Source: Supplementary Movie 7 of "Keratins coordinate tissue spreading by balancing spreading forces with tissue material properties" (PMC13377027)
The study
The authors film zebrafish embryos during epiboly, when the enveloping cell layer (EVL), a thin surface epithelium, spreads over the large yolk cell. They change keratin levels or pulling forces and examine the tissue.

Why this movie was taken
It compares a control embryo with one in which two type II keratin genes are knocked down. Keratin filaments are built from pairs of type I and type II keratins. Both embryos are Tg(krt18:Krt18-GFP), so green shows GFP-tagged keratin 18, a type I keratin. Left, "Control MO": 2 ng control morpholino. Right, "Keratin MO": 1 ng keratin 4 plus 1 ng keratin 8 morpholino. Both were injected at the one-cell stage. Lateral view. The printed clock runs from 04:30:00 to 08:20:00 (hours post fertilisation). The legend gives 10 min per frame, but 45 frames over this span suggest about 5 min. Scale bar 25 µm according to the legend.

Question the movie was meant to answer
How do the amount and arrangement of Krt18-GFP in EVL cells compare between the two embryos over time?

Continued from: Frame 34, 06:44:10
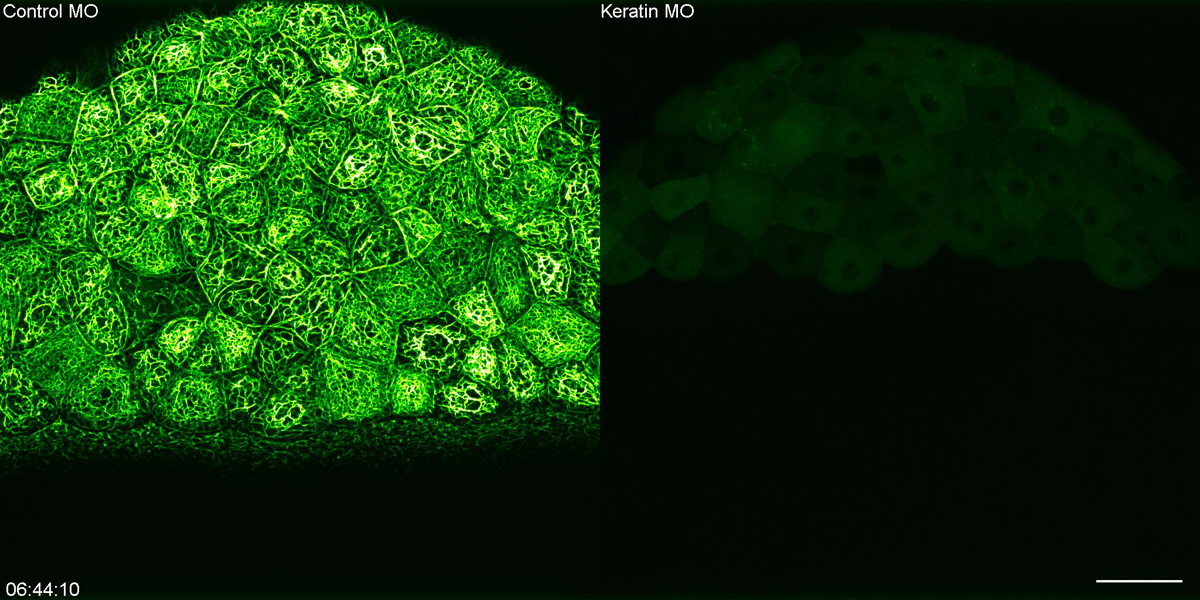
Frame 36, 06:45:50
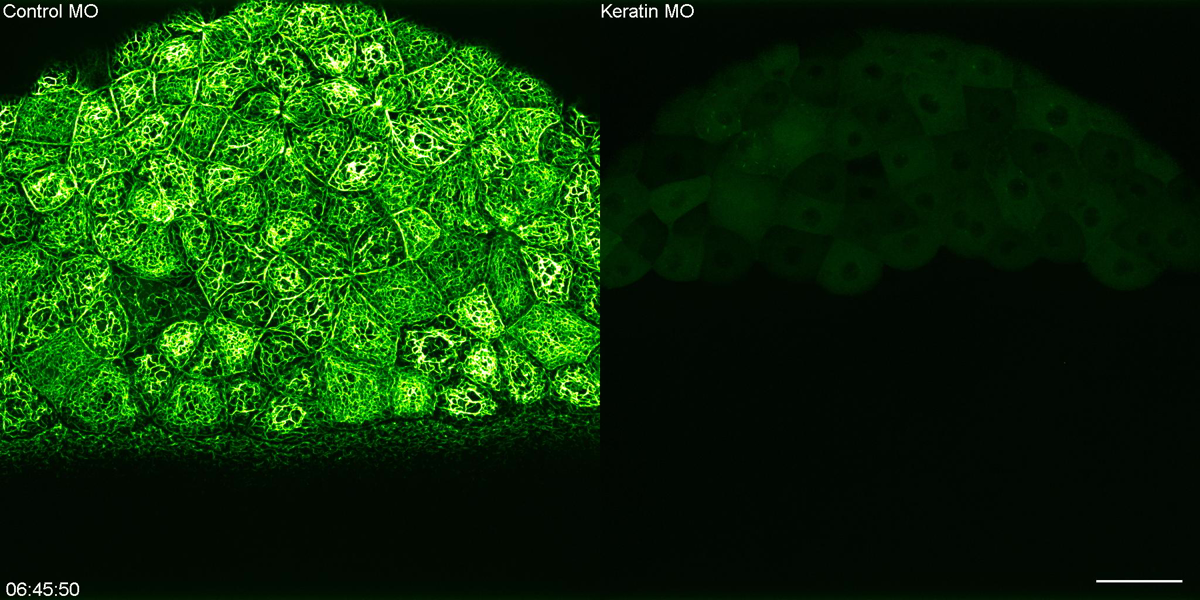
The dividing control cell in the upper rows completes its constriction: the two lobes now stand apart, filaments in each still running to the shared bright point. Keratin drawn into a furrow thus ends concentrated where the daughters stay joined.

Around it the control EVL is quiet, holding its network under load. Nuclear baskets near the margin move about 1 µm by the legend's scale and upper ones half that or less, so any added stretch is slight. The baskets, the straight junctional bundles and the mid-sheet rosette all persist while fine filaments between them shift slightly. A stable framework with a more mobile fine mesh would let the tissue bear tension while still adjusting, though small focus changes could also alter the finer strands. The filament-poor cell behind the marginal rows still holds only short, sparse pieces among densely meshed neighbours, which again favours slow assembly or low Krt18-GFP in that cell.

Knockdown cells barely move and build no mesh. The two rounded cells still lack dark nuclei, and the recent daughters keep their short rods, consistent with small aggregates or filament fragments of Krt18-GFP.

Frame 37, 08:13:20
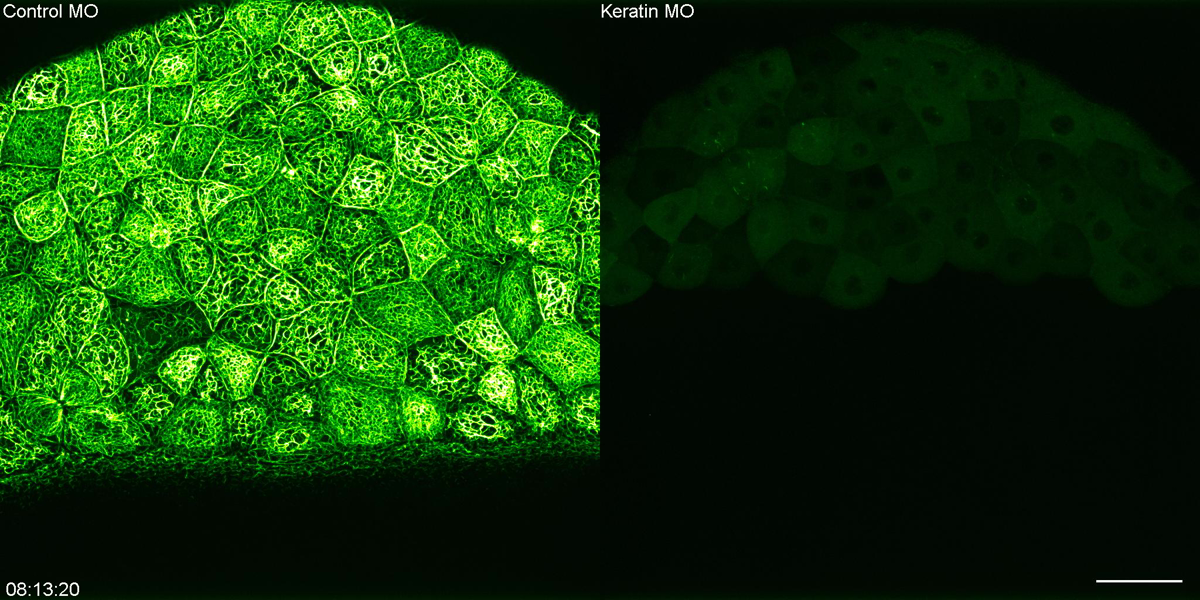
Division has remodelled both sheets across another unrecorded gap, this one matched by a long leap of the clock. The upper control cell that was cleaving is now two cells separated by a keratin-lined junction. Near the margin, a finely meshed, roughly triangular cell has given way to two finely meshed lobes across a cleft, with bright filament tufts meeting at a point between them. By the same signature this is very probably a finished cytokinesis. The marginal cell beside it has lost the clear ring around its nucleus and gathers bright filaments at one edge.

The control sheet has moved about 7 µm in its marginal and middle rows and 4-5 µm higher up by the legend's scale. Stretch or curvature could explain that gradient. More keratin bundles trace cell edges, probably reinforcing loaded junctions. The filament-poor cell behind the margin gains fine strands, including a faint ring around its nucleus, supporting slow assembly.

Knockdown cells have advanced about 4 µm. Where the two large rounded cells lay, smaller cells with dark nuclei now sit in pairs, so both appear to have divided. Several cells hold short, curved Krt18-GFP rods, but no connected mesh forms.

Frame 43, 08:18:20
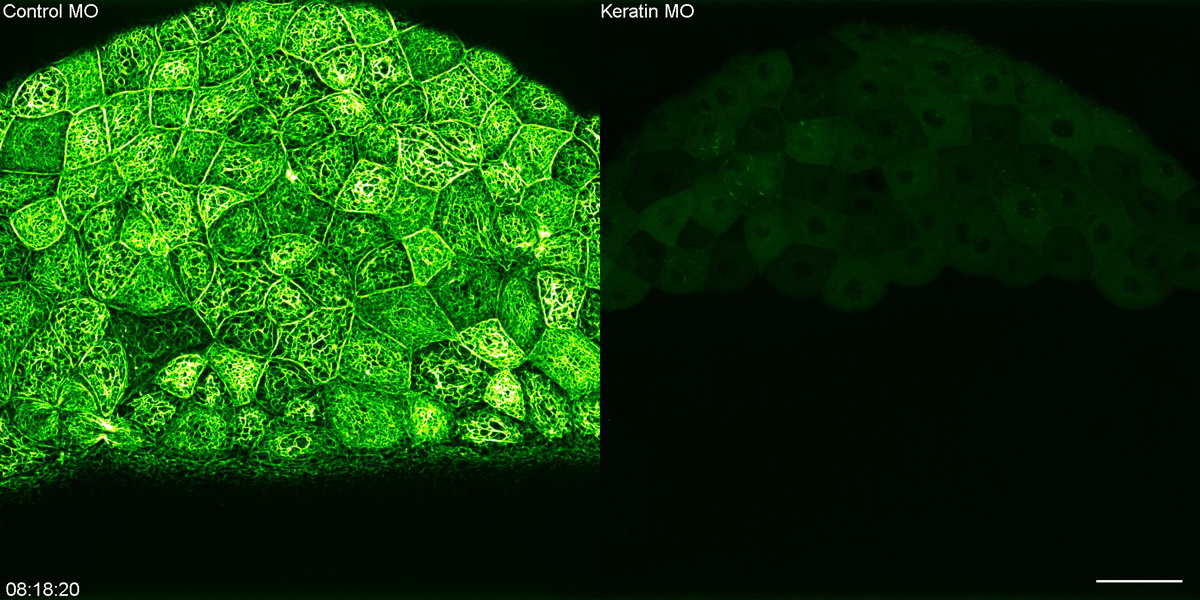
A control cell at the EVL margin is dividing in place. Notches cut in from opposite sides, one beneath the tip of a wedge-shaped neighbour and one from the yolk side, and the cell's filaments are swept into bright bundles that fan out on both sides of the narrowing waist. This is the neighbour of the pair of finely meshed lobes, whose own bright tufts fade meanwhile as their junction settles. Two opposed notches fit a cleavage furrow better than a cell shrinking out of the surface, although chromosomes are not marked. The margin stays attached along the yolk while the furrow forms, so the sheet divides without an evident break.

The rest of the control EVL is in a slow phase, moving about 1-2 µm at every level by the legend's scale, so there is no clear added stretch. Most baskets, junctional bundles and the mid-sheet focus persist.

Knockdown cells move about 1 µm and build no mesh. Recently divided cells keep their dark nuclei, and several cells carry short, curved rods of Krt18-GFP that persist and shift. Some filament fragments may therefore form, perhaps from residual or other type II keratins, without joining into a network.

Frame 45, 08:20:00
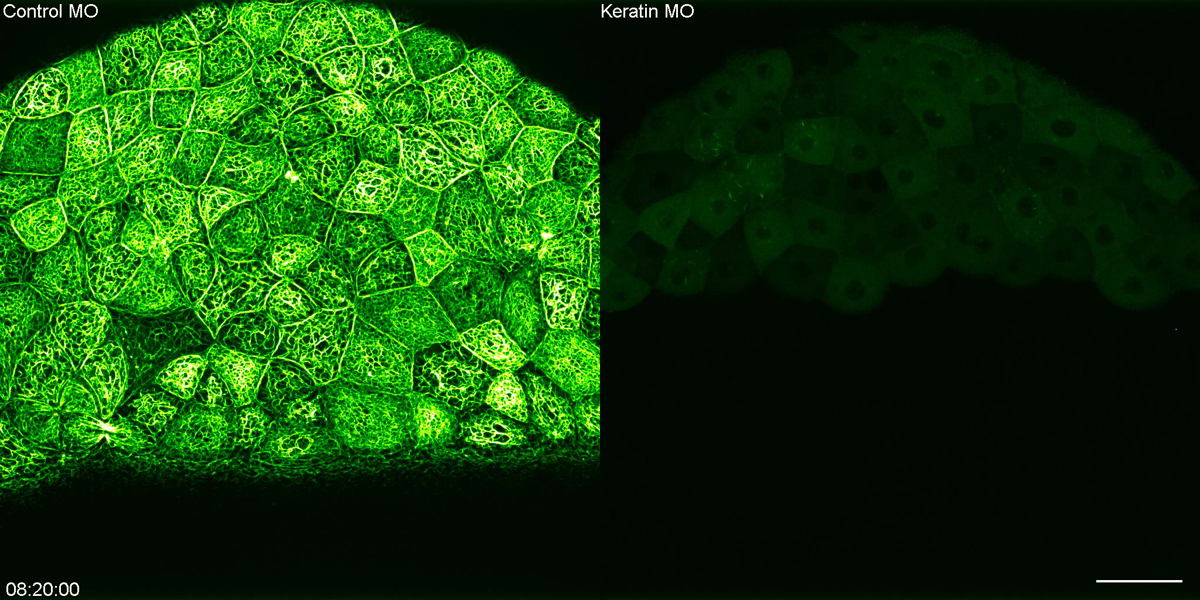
The control EVL ends the movie quietly, moving well under 1 µm by the legend's scale, with its keratin scaffold holding. Junctional bundles persist, as do the bright convergence points mid-sheet, toward the right and near the margin. The marginal focus keeps its fan of bundles at a narrow waist, so that cell looks close to completing its division. The filament-poor cell behind the margin still holds only a sparse mesh.

Knockdown cells barely move and still show mainly diffuse Krt18-GFP, with short rods in several cells.

Across the movie, control cells enrich an existing network, and mean tissue brightness roughly doubles. Knockdown cells brighten too, by about 1.6-fold, yet build only scattered rods late on, never a mesh. This fits Krt18 needing Krt4/Krt8 partners to polymerise well, and perhaps to escape degradation; residual or other type II keratins could supply the rods. Cells divide in both embryos, so losing the network does not stop mitosis. The control sheet also advanced about twice as far, but with one embryo each and possible rotation, that alone does not show that keratin loss slows epiboly.

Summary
The EVL is a surface epithelium drawn over the yolk in epiboly. In other work, desmosome-linked keratin bears load, and from about 6 hpf an actomyosin ring in the yolk syncytial layer tows the margin (PMC8034978). No force was measured here.

At 04:30:00, control cells already hold a wavy filament mesh, often with a basket around the nucleus. By 04:38:20 filaments converge on a few rosettes and short rods dot the adjacent yolk surface. At 05:42:30 the mesh is denser and the margin smoother. Bundles edge some cells from 05:43:20, and by 08:20:00 most cells are outlined and more angular, consistent with junctional reinforcement under tension. The control margin advances roughly 40-45 µm by the legend's scale, partly perhaps by rotation.

Knockdown cells stay mainly diffuse, and their margin advances roughly 20 µm. From 05:43:20 some carry specks that become short rods, but none builds a mesh. Cells divide in both embryos: a knockdown cell at 05:35:00-05:42:30, a control cell at 05:43:20-06:45:50 and another at the margin from 08:13:20.

The movie seems to be short runs separated by unrecorded gaps: both embryos jump together at 04:38:20, 05:35:00, 05:43:20 and 08:13:20, and most advance falls there. The clock is therefore no guide to speed. The stated scale may also make distances about half their true size, since cells look that much smaller than in the study's other movies.

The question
Control EVL cells contain far more Krt18-GFP, arranged as filaments from 04:30:00. Their mean display brightness is about 5 times the knockdown's at the start and 6-7 times at the end, a lower limit because some control signal saturates. It roughly doubles in control and rises about 1.6-fold in the knockdown, which holds soluble-looking protein plus scattered rods. This fits Krt18 needing Krt4/Krt8 to polymerise; degradation of unpaired Krt18 could explain the low level, but the movie cannot show it.

The movie answers clearly for the contrast in amount and arrangement between these two embryos, and only partly for change over time, given gaps, saturation and focus. It does not test whether keratin loss slows spreading, given one embryo each.

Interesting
1. Some control filament foci are cleavage furrows: opposed notches pinch a cell while its keratin bunches into an hourglass, in an upper cell (05:43:20-06:45:50) and at the margin by 08:20:00. Keratin here is gathered, not dissolved. I am confident of these two, less so of the mid-sheet and other rosettes; a diffuse cell shrinking before 05:34:10 may instead leave the surface. Membrane, histone and myosin markers would separate these.

2. Knockdown rods appear first in the daughters of the division seen by 05:42:30. Residual Krt4/Krt8, or another type II keratin, may let short filaments start after mitosis. I am sure of the rods, unsure of their makeup or any link to division. A full mutant and type II keratin staining would test this.

3. Keratin rods lie over the control yolk and form a denser, mesh-like belt beside the margin by 08:20:00; none is visible in the knockdown. The yolk cell may build its own keratin network that couples to the EVL. I am moderately sure of the belt, less of its origin, since the advancing margin could sweep rods together. Yolk-restricted labelling or knockdown would test this.

4. Neighbouring control cells differ in mesh density, and one behind the margin stays sparse to 08:20:00. Uneven transgene expression or slow assembly could explain it, and such cells might deform more. Endogenous keratin staining and single-cell strain tracking would test both.

